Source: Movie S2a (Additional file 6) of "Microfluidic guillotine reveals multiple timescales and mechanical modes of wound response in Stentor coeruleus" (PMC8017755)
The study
The authors cut Stentor cells in two with a microfluidic "guillotine", follow wound closure and cell behaviour afterwards, and use chemical treatments aimed at cilia (nickel chloride) or at contractile fibres called myonemes (potassium iodide) to test what these contribute.

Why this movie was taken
It is the baseline for the cilia measurements, to be compared with wounded and chemically treated cells. It shows one unwounded, untreated control cell. The membranellar band is a dense band of cilia around the anterior of the cell, used for feeding. There is no fluorescent marker; this is a single greyscale transmitted-light view. The methods give high-speed imaging at 5000 frames per second with a 20x objective. The printed clock runs from 0.2 to 199.6 ms, so playback is greatly slowed; the file has 480 frames, about 0.4 ms apart on average. Scale bar 50 µm.

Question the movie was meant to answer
What do the cilia of the membranellar band do in an intact, untreated cell, and how is their activity organised in time and along the band?

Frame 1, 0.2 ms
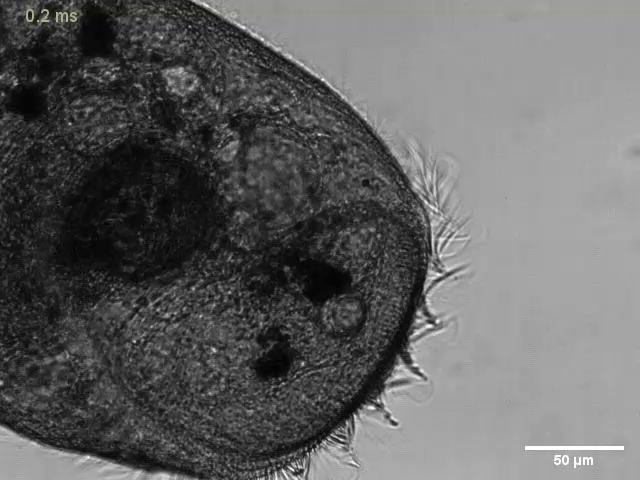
The membranellar band is this Stentor's feeding organ, and it rims the broad anterior end of a single giant cell. Each membranelle is a plate of closely packed cilia, two or three rows deep in other work (PMC7017328), that beats as one paddle. Dynein motors slide the microtubules inside each cilium to bend it. Neighbouring membranelles normally beat slightly out of step, so a metachronal wave runs along the band and drives water and food toward the mouth. Beats of about 16–21 Hz were reported in that study, so 200 ms should span several cycles, giving a baseline of rhythm and coordination for the wounded and treated cells.

Here the band is caught with its membranelles at different bend angles. Cilia 20–30 µm long spread as a fan at one end of the stretch of band seen in profile, while along the rest of the margin they gather into pointed tufts at fairly regular intervals. That repeating pattern is what a metachronal wave would look like when frozen, but one frame cannot show motion or direction. Much shorter body cilia fringe the flank. The cortex is smooth and unbroken, and the cytoplasm holds rounded vacuoles and dense inclusions, probably food in various stages of digestion, as expected of an intact, feeding cell.

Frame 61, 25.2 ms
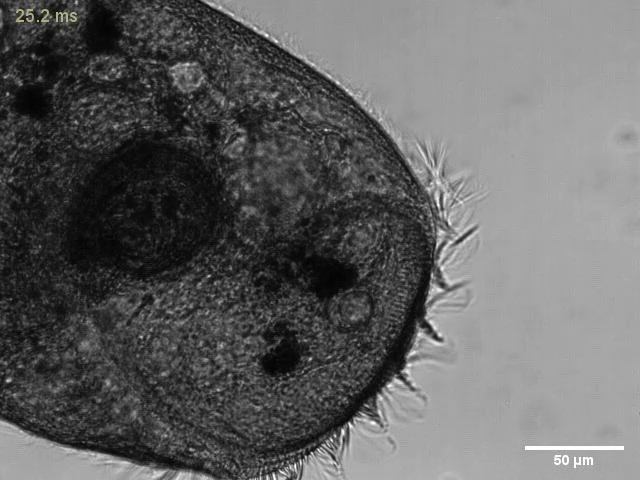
The membranelles are beating in sequence, and the metachronal wave suspected earlier is now seen moving. Each dark tuft, probably several membranelles bunched at a similar stroke phase, passes steadily along the margin toward the fan of cilia. After allowing for the cell's own drift, tufts advance about 13 µm near their bases in 25 ms, or 0.55 mm/s, and a little more at their tips because they splay around a convex rim. Crests stand about 24 µm apart near the bases and 28 µm farther out, so each membranelle should cycle in about 42 ms, or 24 Hz, provided the pattern stays regular. The tufts keep their spacing as they travel, so neighbours hold a stable phase lag, probably through hydrodynamic coupling and basal connections.

Fine striations just inside the margin probably mark membranelle bases, several per wavelength, so the wave passes along fixed paddles. The whole cell advances only about 4 µm without shortening. A Stentor contraction takes milliseconds, so the myonemes have evidently not fired, and the drift is probably ciliary swimming.

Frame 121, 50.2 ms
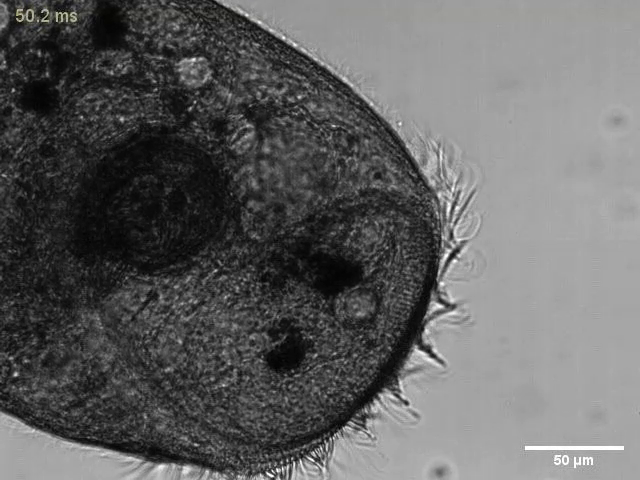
The membranellar band keeps a steady rhythm. Each tuft advances another 13–15 µm toward the fan after correcting for cell drift, again about 0.55 mm/s near the bases. That is about 0.6 of a wavelength in 25 ms, so the pattern has cycled about 1.2 times since the movie began, supporting the estimate of 24 Hz. No tuft stalls or reverses, as expected if dynein-driven beating keeps a fixed phase lag between neighbours.

Paler, bowed cilia lie between the compact tufts and are probably membranelles in another part of the stroke. In the fan, cilia that stood spread out are now swept over or curled into loops, so this region is beating too.

Out-of-focus specks in the water shift together by 8–9 µm, on a path that brings them toward the ciliated rim, while the cell glides 3–4 µm in a different direction. The cell therefore moves rim-first relative to this water at about 0.35 mm/s, as forward ciliary swimming within a drifting medium would produce. A feeding current could add to the approach of the specks but cannot be separated here. The cell does not change shape, so the myonemes remain quiet.

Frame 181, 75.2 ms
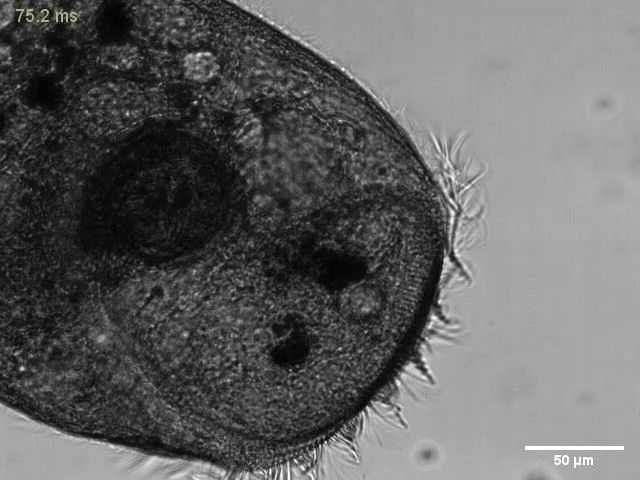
The wave keeps its pace, and the membranelles have now gone through about 1.8 cycles since the movie began. Corrected for cell drift, most well-resolved tufts advance 13–16 µm toward the fan, with crests still 22–27 µm apart near their bases. That again gives 0.55–0.6 mm/s and about 24 Hz. Followed in finer steps, the tufts progress gradually without a halt or jump, which argues against aliasing and fits dynein-driven strokes passing a steady phase delay between neighbours.

The cilia of the fan, curled and swept over before, are splayed outward again, so they also beat repeatedly, though their crests are harder to separate. Tufts lean away from the direction of wave travel, but this side view cannot resolve the full stroke. In other work Stentor membranelles beat at right angles to the wave (PMC7017328), so much of the stroke may run toward or away from the viewer.

Widely separated specks move about 10 µm in nearly the same direction, which points to bulk water movement rather than a current focused on the mouth. The cell drifts 3–4 µm without shortening and still travels rim-first relative to the specks.

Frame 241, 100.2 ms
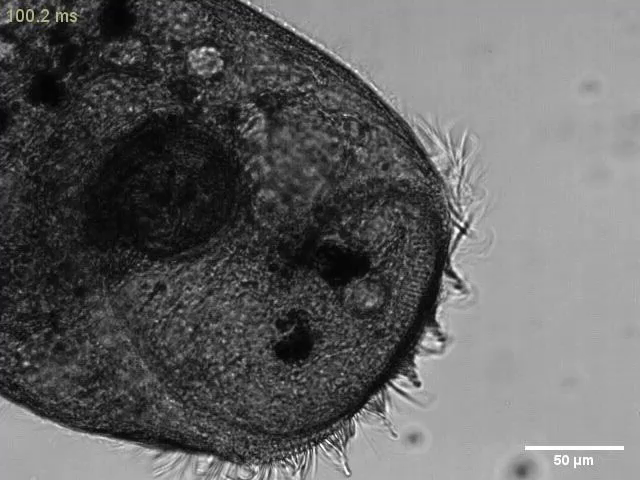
The metachronal wave holds its rhythm, now about 2.4 cycles into the record. The resolved crests move about 12–16 µm toward the fan, relative to the cell, at roughly 0.55 mm/s near their bases and a little faster at their splayed tips. They remain 22–27 µm apart at the bases, so the rate still fits 24 Hz.

Each tuft changes shape as it travels, its tip pointed, then hooked or trailing a pale loop. This suggests that successive membranelles take over the same stroke phase while their bases stay put. The leading crest appears to merge into the splayed cilia of the fan, where the band's curvature probably turns the strokes toward a different view.

Near and distant specks all move about 10 µm in the same direction, even one close to the tufts, which strengthens the case for bulk flow; any feeding current cannot be separated here. The cell drifts about 3 µm on a different heading, so it keeps moving rim-first through the water at about 0.4 mm/s, still uncontracted.

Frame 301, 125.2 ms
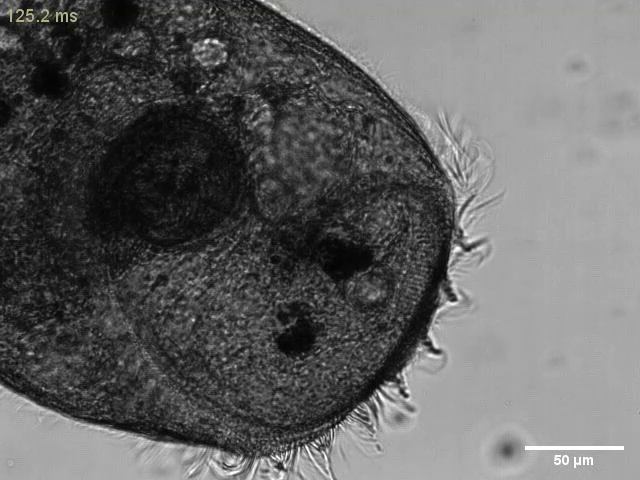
The membranelles carry on with the same ordered beat, now about three cycles since the movie began. Corrected for cell drift, the clearer crests travel about 11–16 µm toward the fan near their bases, about 0.55 mm/s, and they stay 22–27 µm apart. The rate is therefore still close to 24 Hz, with no sign of speeding up or slowing down. The crests advance without stalling, and the leading one opens into long, separated cilia as it nears the fan.

Deeper in the cell, a curved line bordering the finely granular area has gradually sharpened into a row of fine, ladder-like marks. This could be another stretch of the membranellar band or a cortical ciliary row coming into focus. Deep structures also shift by slightly different amounts, so the cell is probably tilting or rolling slightly, as swimming Stentor do, rather than remodelling its cortex. It does not shorten, so there is still no sign of myoneme contraction.

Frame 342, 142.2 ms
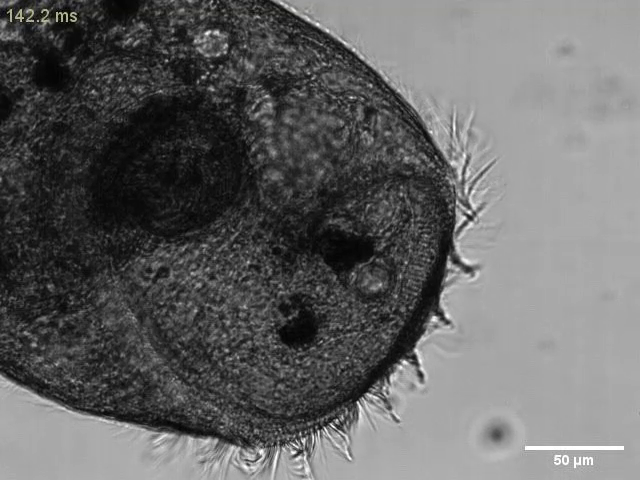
The metachronal wave keeps its pace. Corrected for cell drift, the clearer crests advance roughly 9–11 µm near their bases in 17 ms, about 0.6 mm/s, while staying 22–27 µm apart. That again implies about 24 Hz, or 0.4 of a cycle. Cilia of the fan that were looped over now stand out as straighter, separate bundles, as expected when they enter a different part of the stroke.

The ladder-like row across the body is probably another stretch of the membranellar band seen through the cell. It curves toward the ciliated margin and encloses the finely granular area, probably the frontal field. Bright patches beside it, about 20 µm apart, pass along the row toward the margin at roughly 0.5 mm/s, repeating at about the rate of the visible tufts. They are probably out-of-focus membranelles beating in the same wave.

Specks throughout the water shift together by 9–10 µm, faster than before, and the cell drifts 4–5 µm at an angle to them. Both share a component of motion that has quickened, so bulk flow probably carries them, while the cell still gains on the water rim-first at about 0.4 mm/s. The cell remains uncontracted.

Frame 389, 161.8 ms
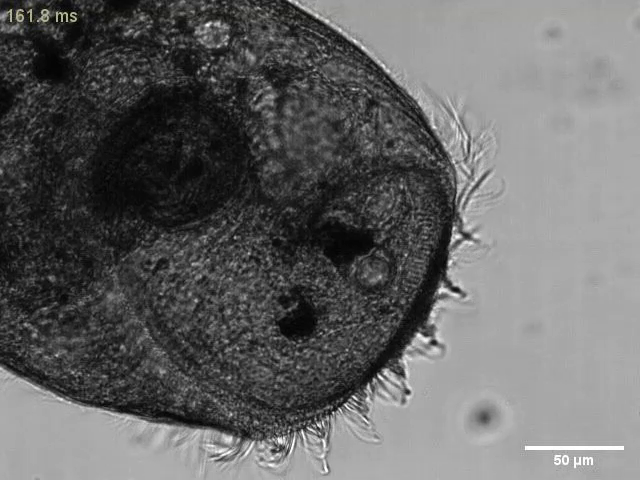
The membranelles continue the same travelling beat, nearly four cycles since the movie began. Corrected for drift, the clearer crests advance about 11–12 µm near their bases in 20 ms, near 0.55 mm/s, and stay 21–27 µm apart, which again fits about 24 Hz. They move steadily toward the fan, and pale loops swell beyond the tufts and then fade. These are probably cilia bending through another part of the stroke, though a side view cannot separate power from recovery.

The ladder-like marks inside the margin keep their place in the cell while crests pass beside them, as expected if they are fixed membranelle bases. If the rungs, roughly 2.6 µm apart on the inner side of this curved band, are individual membranelles, a wavelength spans about eight, so each would lag its neighbour by some 5 ms.

Cilia of the fan that were straight bundles are now bowed and hooked. Specks shift together by 10–11 µm, still suggesting bulk flow, and the cell drifts about 4 µm without contracting.

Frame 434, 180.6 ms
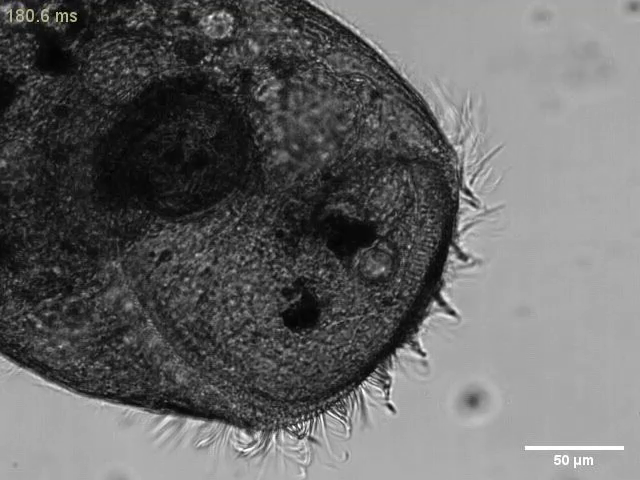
The membranellar band is still passing the beat from one membranelle to the next, now a little over four cycles since the movie began. After correction for drift, the best-resolved tufts advance 10–12 µm near their bases in 19 ms, about 0.55 mm/s, and stay 21–27 µm apart. That is just under half a cycle, again about 24 Hz. The bowed cilia of the fan have straightened and splayed again as another dark crest reaches them.

The wave also still runs along the deeper ladder-like row. Diffuse bright patches beside it lie about 20 µm apart and shift about 9 µm toward the ciliated margin, opposite to the cell's drift. Out-of-focus membranelles beating on a continuous band would look like this, and their closer spacing is probably foreshortening of a stretch seen at a slant.

Specks again move together by about 10 µm, and the cell drifts 4–5 µm without shortening, so its myonemes stay quiet.

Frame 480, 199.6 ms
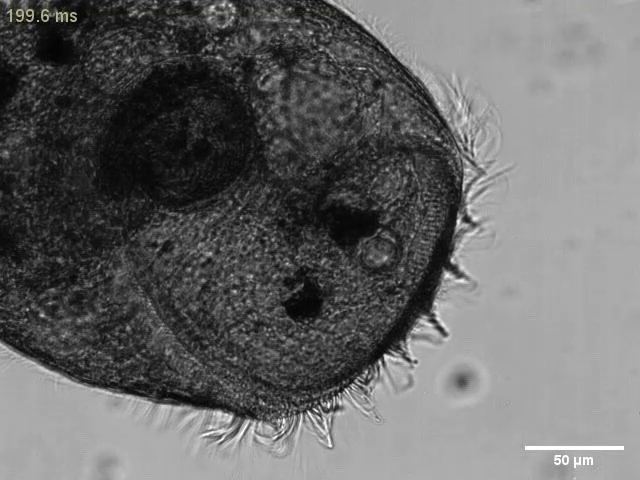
The membranelles end the record in the same ordered beat, about four and three-quarter cycles since the movie began. Corrected for cell drift, the clearer crests travel about 10–12 µm toward the fan near their bases in 19 ms, 0.55–0.6 mm/s. Their spacing of 22–28 µm there averages about 25, so the rate is again about 24 Hz. Fan cilia that were splayed now include bowed, looped ones, as in earlier cycles.

Along the deeper ladder-like row, patches again move toward the ciliated margin, supporting one wave running along a continuous band.

The cell drifts 4–5 µm without contracting. Specks move about 11 µm together, so feeding flow remains unmeasured, but the cell is still moving rim-first relative to them at about 0.4 mm/s, as a swimming Stentor would.

This intact cell's baseline is therefore steady beating at about 24 Hz with a stable phase lag and no pause or reversal. Wave speed is close to the 0.58 mm/s reported for a control Stentor elsewhere, although that cell beat at 16 Hz (PMC7017328). Wounding or nickel could alter either rate or coordination, and the two should be judged separately. One cell over 200 ms cannot show slower modulation.

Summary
This intact Stentor runs its membranellar band as one coordinated organ. Dynein bends the cilia of each membranelle, and neighbours repeat the stroke after a short delay, so a metachronal wave passes along membranelles whose bases stay put. At 0.2 ms the membranelles stand at different stroke phases. By 25.2 ms the dark crests, where they bunch together, are moving along the margin toward a fan of long cilia at one end of the visible band. From then to 199.6 ms the wave keeps the same pace: crests stand about 25 µm apart near the bases (28 µm farther out, where the tufts splay), travel at about 0.55 mm/s there (0.65 mm/s farther out), and recur every 42 ms. That is a beat of about 24 Hz, or four and three-quarter cycles. The cilia of the fan alternate between splayed and looped as crests arrive. By 125.2 ms a deeper ladder-like row has sharpened, probably another stretch of the band coming into focus as the cell tilts, and the same wave runs along it toward the margin. The cell drifts about 35 µm without shortening, so its myonemes never visibly contract. The water drifts too, and relative to it the cell moves rim-first at about 0.4 mm/s, probably by swimming. Feeding flow cannot be separated from this.

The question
The membranellar cilia beat continuously, in sequence, at about 24 Hz. Each membranelle lags its neighbour by a stable delay, so evenly spaced crests run one way along the band without pause or reversal. The movie answers this clearly for the visible margin. Frames at 25.2, 50.2 and 75.2 ms establish the travelling wave, and those from 100.2 to 199.6 ms show it persisting. For the deeper stretch the direction and approximate rate are supported, but single strokes are not resolved. The answer is partial for the rest: crests in the fan are hard to separate, and power and recovery strokes cannot be told apart, perhaps because membranelles beat at right angles to the wave (PMC7017328). One cell over 200 ms cannot show variation between cells or slower changes.

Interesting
1. The ladder rungs inside the margin, about 2.6 µm apart, suggest roughly eight membranelles per wavelength and a 5 ms lag between neighbours. I am confident of the wave, moderately of the lag. Ablating a few membranelles or raising viscosity would test whether basal connections or hydrodynamic coupling sets it.

2. Patches along the deeper row move toward the ciliated margin at about 0.5 mm/s and at nearly the margin's beat rate. This fits one wave running around a curved band, as reported for Stentor, where it starts from the gullet (PMC7017328). Confidence is high for the direction, moderate for continuity, because the corner joining the two stretches is not resolved. Imaging the cell end-on, or at two focal planes at once, could follow crests around it.

3. The cell's drift turns sideways and quickens after about 125 ms, and the specks speed up with it, from about 0.35 to 0.55 mm/s, while the cell's speed relative to the water stays near 0.4 mm/s and the beat does not change. A change in bulk flow therefore explains the altered drift better than a change in steering. Confidence is moderate, since the specks are out of focus and lie within a cell's width of the band. Imposing known flows on tethered cells with tracer beads would separate swimming, feeding current and bulk flow.

